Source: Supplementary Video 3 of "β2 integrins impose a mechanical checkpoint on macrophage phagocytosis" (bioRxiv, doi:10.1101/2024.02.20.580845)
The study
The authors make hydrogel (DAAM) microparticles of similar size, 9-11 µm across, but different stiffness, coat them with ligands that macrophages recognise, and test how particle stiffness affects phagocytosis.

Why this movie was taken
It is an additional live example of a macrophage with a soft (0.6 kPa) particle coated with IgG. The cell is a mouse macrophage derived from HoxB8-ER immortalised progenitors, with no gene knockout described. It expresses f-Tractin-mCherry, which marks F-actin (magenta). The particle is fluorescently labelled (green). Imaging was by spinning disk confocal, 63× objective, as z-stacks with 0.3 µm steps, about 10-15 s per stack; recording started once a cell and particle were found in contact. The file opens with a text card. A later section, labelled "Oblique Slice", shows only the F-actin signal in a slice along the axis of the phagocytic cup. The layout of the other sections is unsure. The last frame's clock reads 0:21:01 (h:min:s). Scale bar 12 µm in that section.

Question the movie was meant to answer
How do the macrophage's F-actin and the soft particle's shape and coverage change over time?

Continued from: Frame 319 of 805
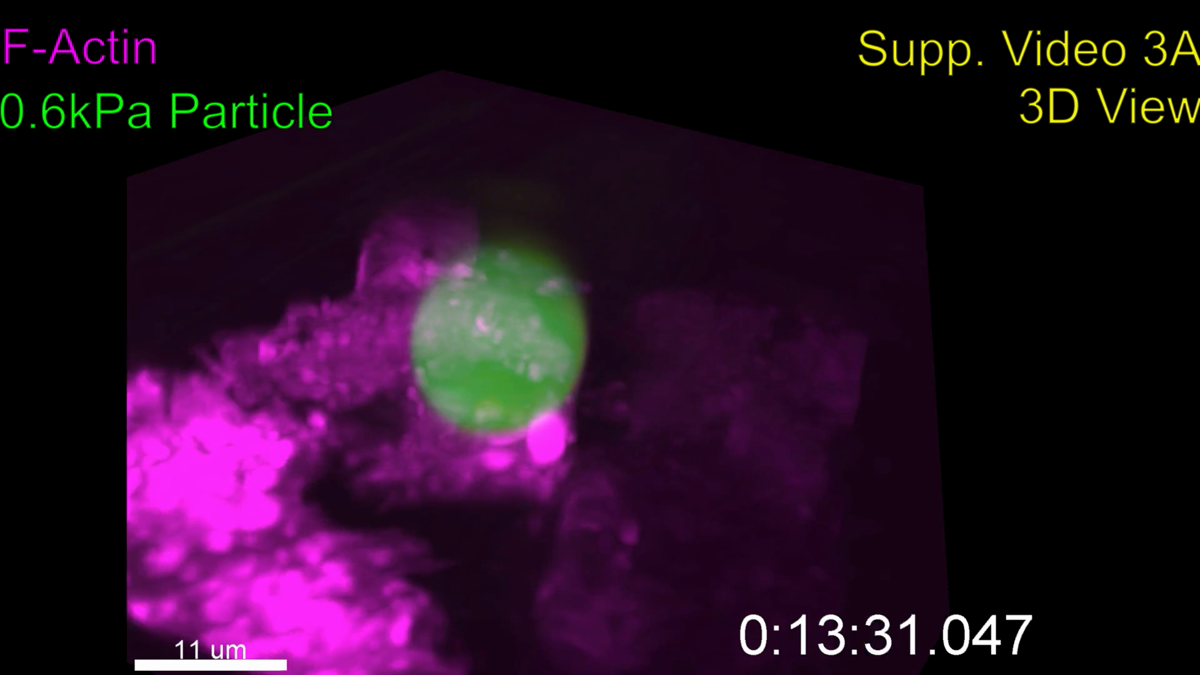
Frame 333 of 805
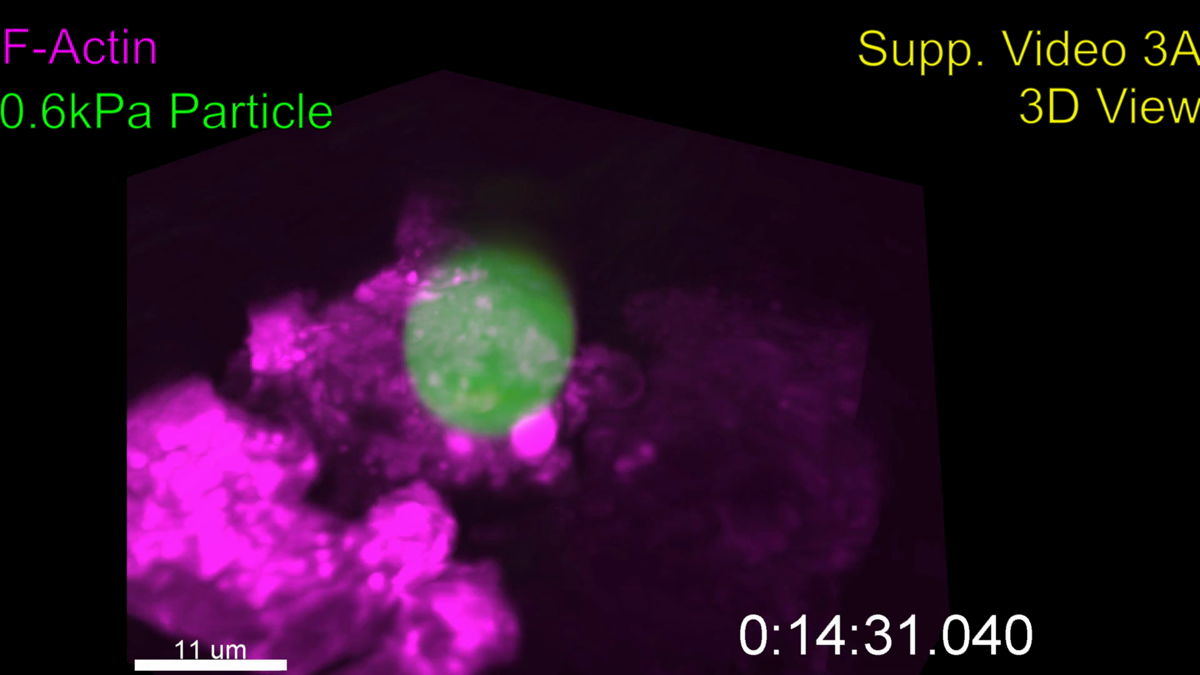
The macrophage keeps its phagocytic machinery quiet on the particle while its edges go on protruding and withdrawing nearby. The sheet beside the particle's top is still broad at 13:46, narrows to a tall spike by 14:16 and mostly collapses by 14:31. Short F-actin streaks at its base cross the particle's upper edge, then thin out. No dense rim advances from there, so this looks more like ruffling beside a finished or nearly finished cup than renewed engulfment.

The faint mottling now reaches farther down the particle's host-facing side, narrowing the bare lower face. Thin cortical actin may be returning, or the particle may be turning. It stays round and drifts just under 1 µm toward the host with the basal body, continuing the slow inward movement; sealing remains unproven.

The host also gathers actin into a dense knob at its outer margin, perhaps a retracting edge. The brighter neighbour raises a hollow, rounded fold by 14:16 that condenses by 14:31, possibly a macropinocytic cup, and faint rounded outlines appear beyond the particle's far side.

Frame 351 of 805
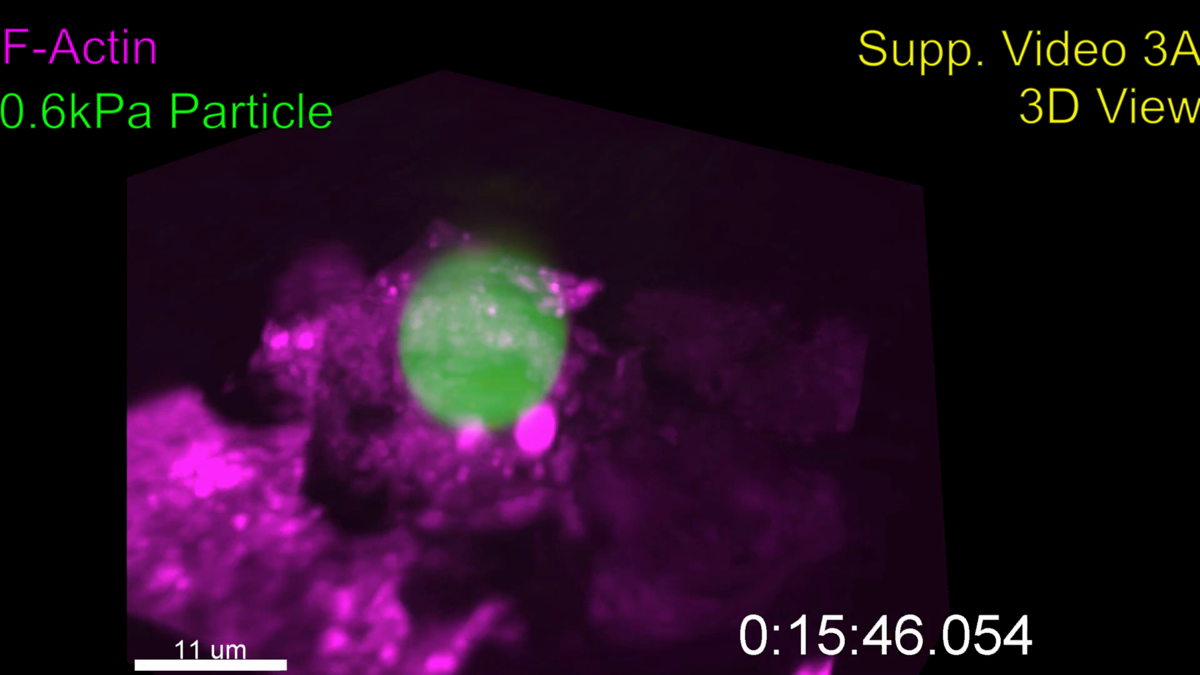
The macrophage restarts F-actin assembly around the top of the particle, which weakens my reading that the cup was already finished. The host-side streak brightens by 14:46, while a small new streak appears on the opposite upper edge. At 15:01-15:16 actin flanks the top on both sides. The host-side streak then breaks into spots, while the far one grows into a patch with a short flap projecting off the particle by 15:46. This could be a late rim closing a remaining opening there, or renewed ruffling over a sealed phagosome; no fusion marker decides.

A small patch low on the face fades after 14:46, leaving the lower face largely bare again, so the downward spread of mottling was not a steady return of cortex. The particle stays round.

The host's outer knob loosens as a thin sheet spreads beside it. The brighter neighbour's rounded fold disappears and its dense clumps later disperse, so its actin is probably being disassembled and redistributed as it flattens.

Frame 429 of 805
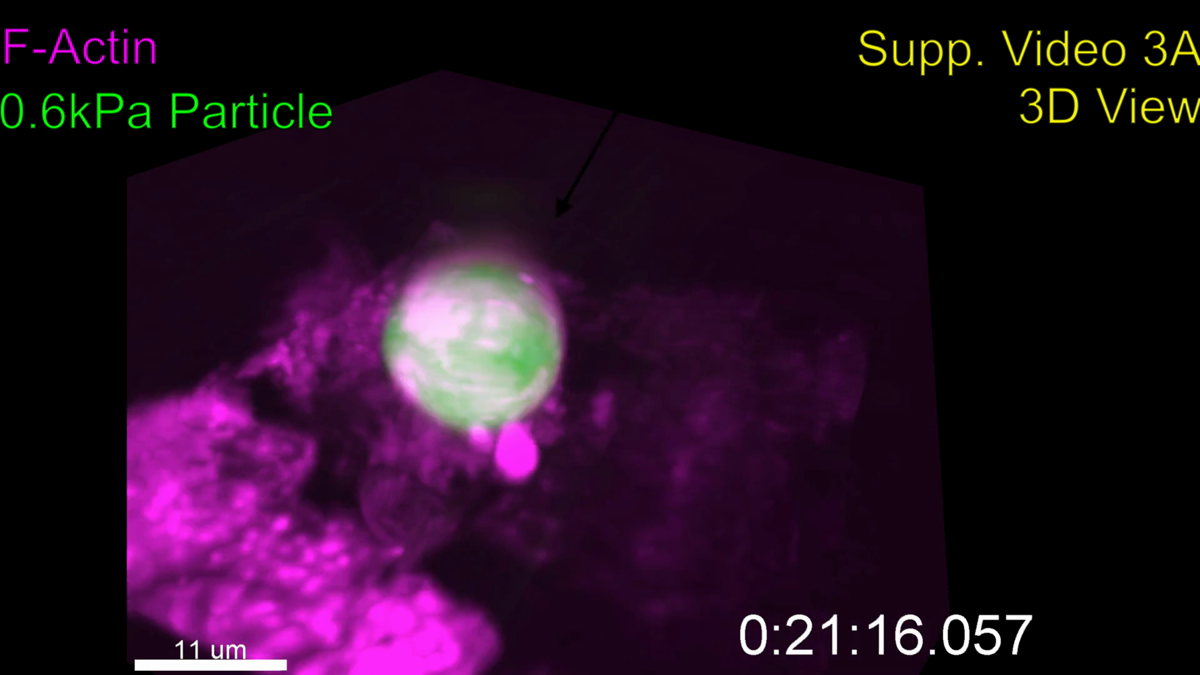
The macrophage repeatedly builds and dismantles F-actin around much of the particle, in pulses lasting a minute or two. The far-edge flap shrinks and is gone by 18:16, when a patch brightens on the lower face. A second, larger pulse covers the upper host-facing side at 19:16-19:46 and fades to a few spots near the top by 20:16. By 21:16 a third pulse has formed a dense, streaked coat over most of the face, strongest on the host-facing side, with a thin F-actin rim outlining the top and the far edge.

Each pulse appears and disappears in place, without a dense rim marching across the particle. In other macrophages, sealed phagosomes can undergo repeated actin 'flashes', cage-like coats built through Arp2/3, though in one study these were frequent around yeast and rare around IgG-coated beads (PMC2920849). That fits this rhythm better than a cup resuming its advance, but without a membrane marker renewed Fcγ receptor signalling in an open cup cannot be excluded. The particle stays nearly round, without a waist.

The bright basal body stays close beneath the particle throughout, changing shape slightly, with a smaller actin spot beside it. The neighbour keeps remodelling, so motility continues beyond the cup.

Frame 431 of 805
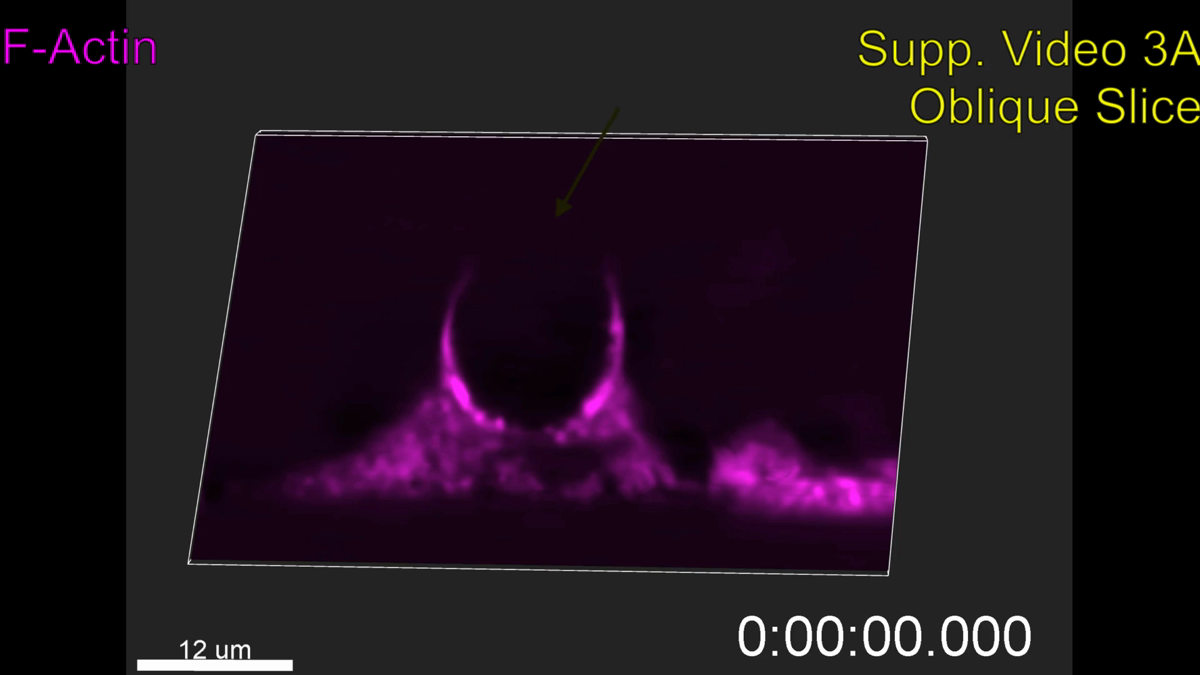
The macrophage is back at the start of its stall: the clock has reset to zero, so this open cup is the earlier state seen from the side, not the coat of 21 minutes falling apart. The slice shows F-actin walls already past the particle's widest point and beginning to curve inward, with a wide opening at the top. This supports a stalled, more than half-finished cup and a truly uncovered cap.

F-actin is densest on the lower flanks, breaks into spots with a gap at the base, and tapers toward the rim. The basal gap suggests local clearance, while the weak rim suggests that little assembly is driving it forward, although signal lost with depth could exaggerate this. The smooth walls show no obvious constriction; the particle itself is not displayed.

The host's body spreads beneath the particle as a pedestal, correcting my picture of a host mainly beside it; the separate bright cell is probably the neighbour.

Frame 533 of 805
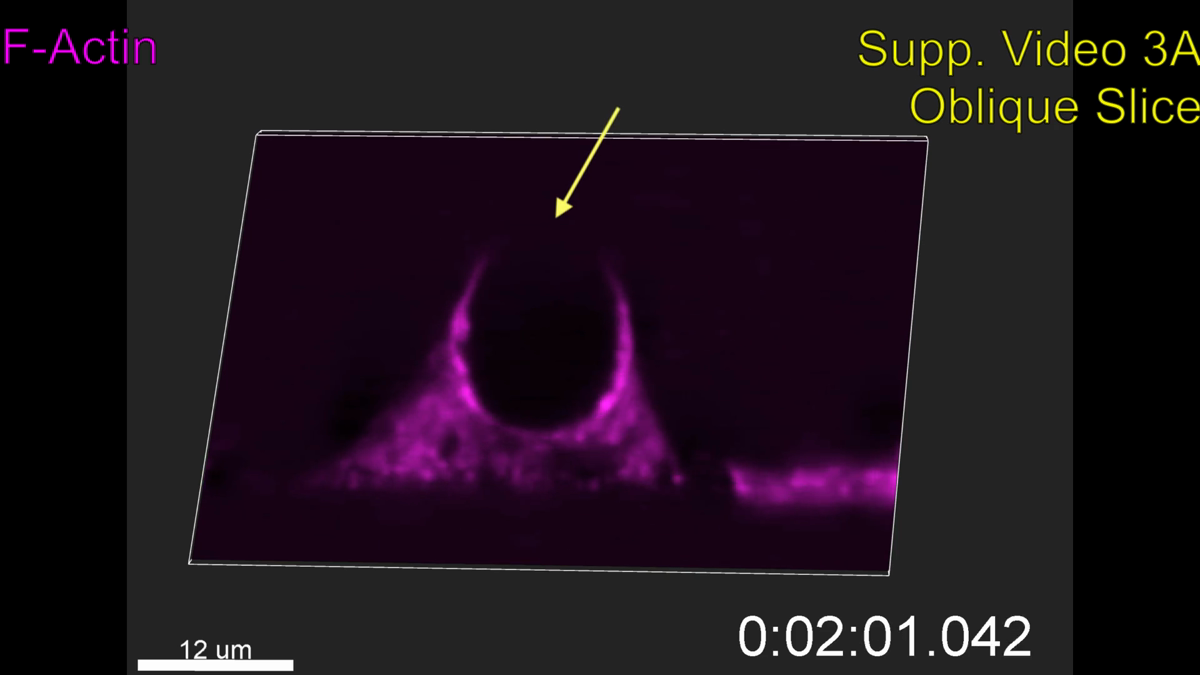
The cup stays stalled with its mouth wide open, while the actin holding the particle is rebuilt beneath an almost stationary rim. Over two minutes one wall tip leans inward and the opening narrows by perhaps 1 µm, so at most there is slow creep, and the rim remains faint. The dense F-actin on the lower flanks breaks into smaller spots, some of them higher on the walls, suggesting that assembly sites turn over or shift along the particle.

A thin, nearly continuous F-actin layer crosses the base by 46 s and persists, so the gap I read as basal clearance was transient. Base clearing, which usually accompanies closure, has not taken hold. The actin-outlined cavity looks slightly narrower and more oval, possibly from mild squeezing, though a small shift through the slice could do the same.

The host's body draws in at its margin and rises along the flanks, probably through contraction or cytoplasm moving upward. The neighbour flattens its ruffle, reaches the host by 46 s, then retracts by 2:01.

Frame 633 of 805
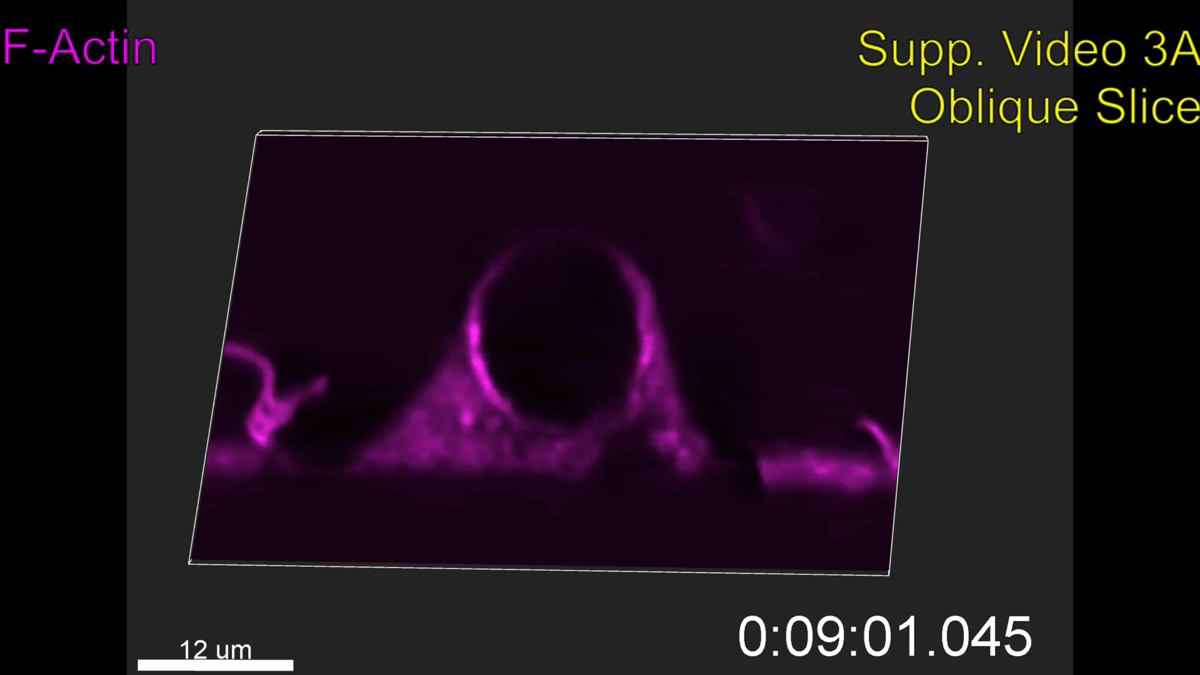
The macrophage breaks its stall and carries F-actin over the particle's top. The mouth first creeps from about 10 to 8-9 µm wide by 3-4 min, then holds there until about 7 min while dense actin keeps turning over on the lower flanks. By 8:01 the walls arch clearly further inward. A faint signal then appears at the top between about 8:01 and 8:31, and by 9:01 a thin, faint arc nearly bridges the opening.

Meanwhile, F-actin shifts up the cup: dense patches now sit on the mid and upper walls, and the bright layer that lined the base at 6-7 min fades into diffuse cytoplasmic signal. One lower flank clears too, while the other stays dense. Base clearance therefore accompanies rim advance, as in other phagocytic cups of large targets (PMC4634337), perhaps because disassembly frees actin and regulators for the rim. The cavity is a smooth oval, about 1.2 times taller than wide, without a waist; axial blur could produce much of that stretch, so strong squeezing is not shown.

This suggests that the clearance after 9:01 in the whole-particle view belonged to a closing cup rather than one letting go. One slice without a membrane marker cannot prove sealing. Nearby, a tall ruffle rises and folds, so protrusion continues outside the cup.

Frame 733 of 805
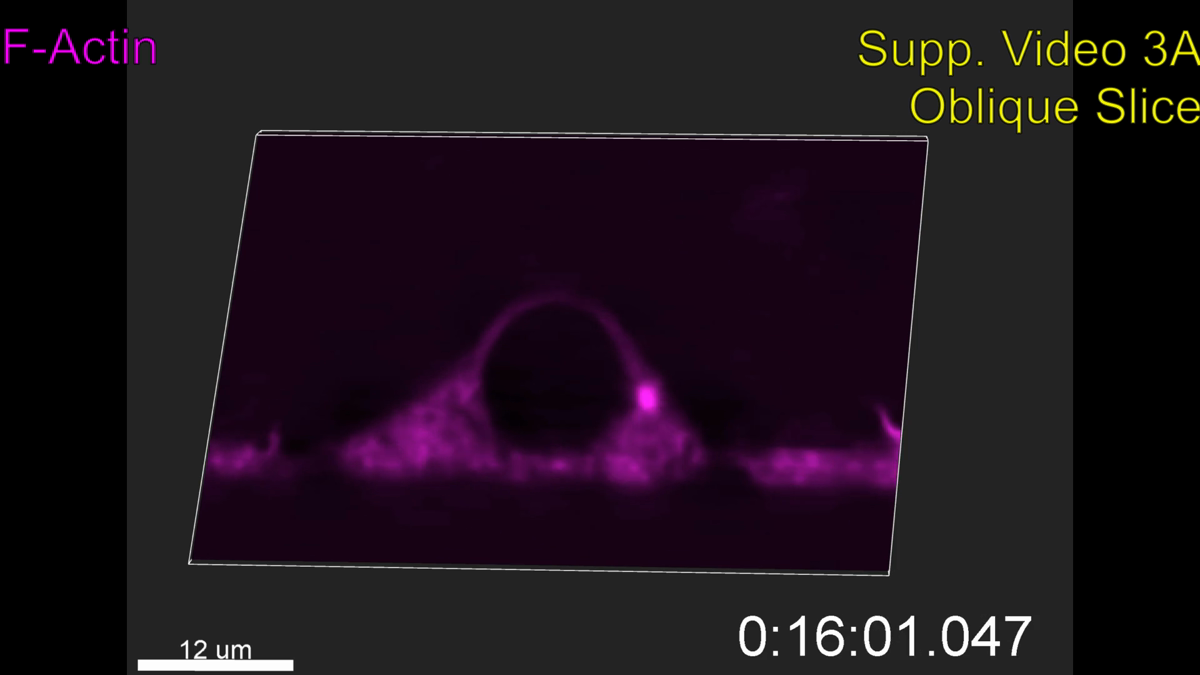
The macrophage finishes covering the particle and draws it down into its body. By 10:01 the dense F-actin has left the lower flanks and sits in patches on the upper walls. At 10:01-10:16 the faint arc at the top brightens several-fold into a continuous band, with small ruffles rising from its outer face, as if the rims had just met. By 11:16 most of that F-actin has dispersed, leaving a faint, continuous layer like ordinary cortex, so assembly has probably wound down.

The actin-outlined cavity then sinks: its top drops roughly 4 µm by 16:01 and its base about 1.5 µm, leaving only a thin strip of cytoplasm beneath it. Cortical tension or actomyosin pulling probably seats the phagosome as the host flattens. The cavity also becomes rounder, and its width falls from about 12 to 10 µm. The particle narrows much less in the whole-particle view, so a shift of the slice off its centre probably explains most of this, with mild compression possible.

This makes closure near 10 minutes likely, so the late F-actin pulses seen in the whole-particle view probably formed around an internalised particle, though fusion is still unproven. A compact F-actin spot brightens on one flank from 14:46; it may be new assembly or the basal body entering the slice.

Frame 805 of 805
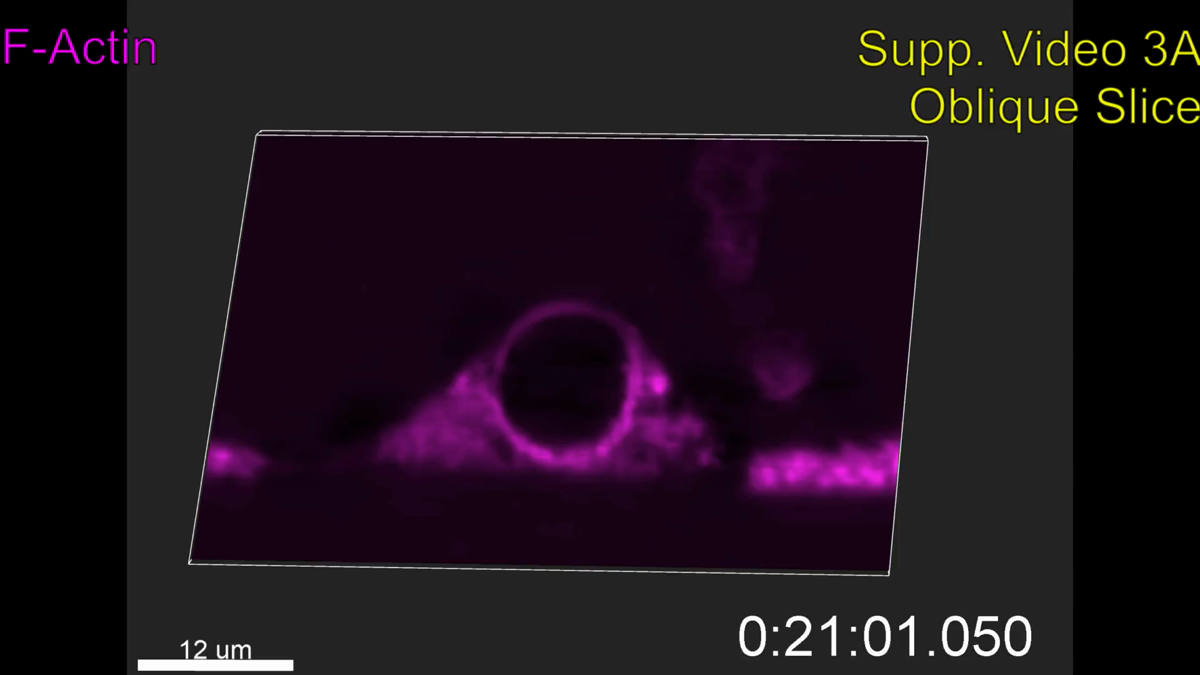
The macrophage now assembles F-actin in pulses around a particle that is probably already inside it. From 16:46 short stretches of wall brighten and fade, and the upper walls thicken by 19:01-19:31. A nearly complete F-actin ring forms at 19:46-20:01, fades within half a minute, and is rebuilt by 20:46-21:01, now strongest at the base and one side, where it stands apart from the host's outer edge. Repeated assembly and loss in place fits actin 'flashing' on a sealed phagosome, known from other work (PMC2920849), although flashes were rare on IgG-coated beads there. It supports the view that the late coat was not a stalled cup resuming.

At 20:16 small looped ruffles rise outward from the membrane over the particle's top and are gone by 21:01, so that surface behaves like ordinary plasma membrane, again favouring closure, though fusion remains unproven. The cavity stays nearly round with no waist; it measures 9-10 µm at the end, which could mean mild compression or a slice shift.

The compact spot persists outside the ring, so it is probably the basal body rather than phagosomal actin. Overall, a long stall gives way to completed coverage without obvious strong squeezing.

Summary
Fcγ receptors binding IgG normally trigger F-actin assembly that drives a phagocytic cup around a target until its rim closes. When the clock starts, this macrophage has already carried its cup past the soft particle's widest point, leaving the top open. The rim creeps for 3-4 minutes, narrowing the mouth from about 11 to 8-9 µm, then holds until about 7 minutes while dense F-actin patches keep forming and dispersing on the walls, so the cup is stalled but not inactive. F-actin then shifts from base to upper walls, and a faint arc crosses the top between about 8:00 and 9:00. Between about 9:00 and 10:30 most F-actin clears from the particle, the top arc briefly brightens near 10:00-10:15, and by 11:16 the walls resemble ordinary cortex. The host draws the particle down several micrometres by 16:01, probably through cortical tension or actomyosin pulling. From about 18 minutes F-actin flares in pulses, probably around a sealed phagosome. The host and neighbour ruffle throughout.

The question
The movie answers partly. F-actin dynamics and coverage are fairly clear: slice frames 431 and 533 show a wide-open, barely moving cup, frame 633 the faint bridging arc, frame 733 dispersal and sinking, and frame 805 the late ring. The 3D view shows the shrinking bare cap (frames 55 and 187), ruffling at the top (227 and 251) and clearance (269 and 277). The particle never forms a waist, but it is deformed: it starts egg-shaped with a flattened far flank, and becomes a smooth oval as the F-actin clears by 10:16. Axial blur stretches even stiff spheres, so the elongation alone proves little. The slice omits the particle, and membrane fusion is unproven. The authors' legends describe stiff particles engulfed within 5 minutes and other soft ones never finished, which fits a softness effect; this one cell cannot show it.

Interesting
First, the stall ends as F-actin leaves the base and the rim advances. Clearance might release the stall or merely accompany closure. In other macrophages, inactivating Rac and Cdc42 is needed to finish eating large particles (PMC4634337). The sequence is fairly sure, the cause a guess. Imaging active Rac or Cdc42 alongside F-actin, and inhibiting PI3K acutely during the stall, would test it.

Second, F-actin coats pulse around the particle at about 18:15, 19:30-20:00 and 21:00, some eight to eleven minutes after apparent closure. They may be phagosomal actin flashes, perhaps because the soft cargo is still being squeezed. The pulses are clear, their meaning only moderately sure. A membrane marker, an antibody added outside to test sealing, and Arp2/3 inhibition after closure would help.

Third, the particle's flattened flank springs back just as the dense F-actin disappears, suggesting that the stalled cup's actin was holding the gel out of shape. The timing is fairly sure, the force source a guess. Mapping particle curvature in full stacks, with and without Arp2/3 or myosin inhibition, would decide. The later narrowing of the slice cavity, from about 12 to 10 µm, is weaker evidence for squeezing, because the whole particle narrows by only about 5-7%.

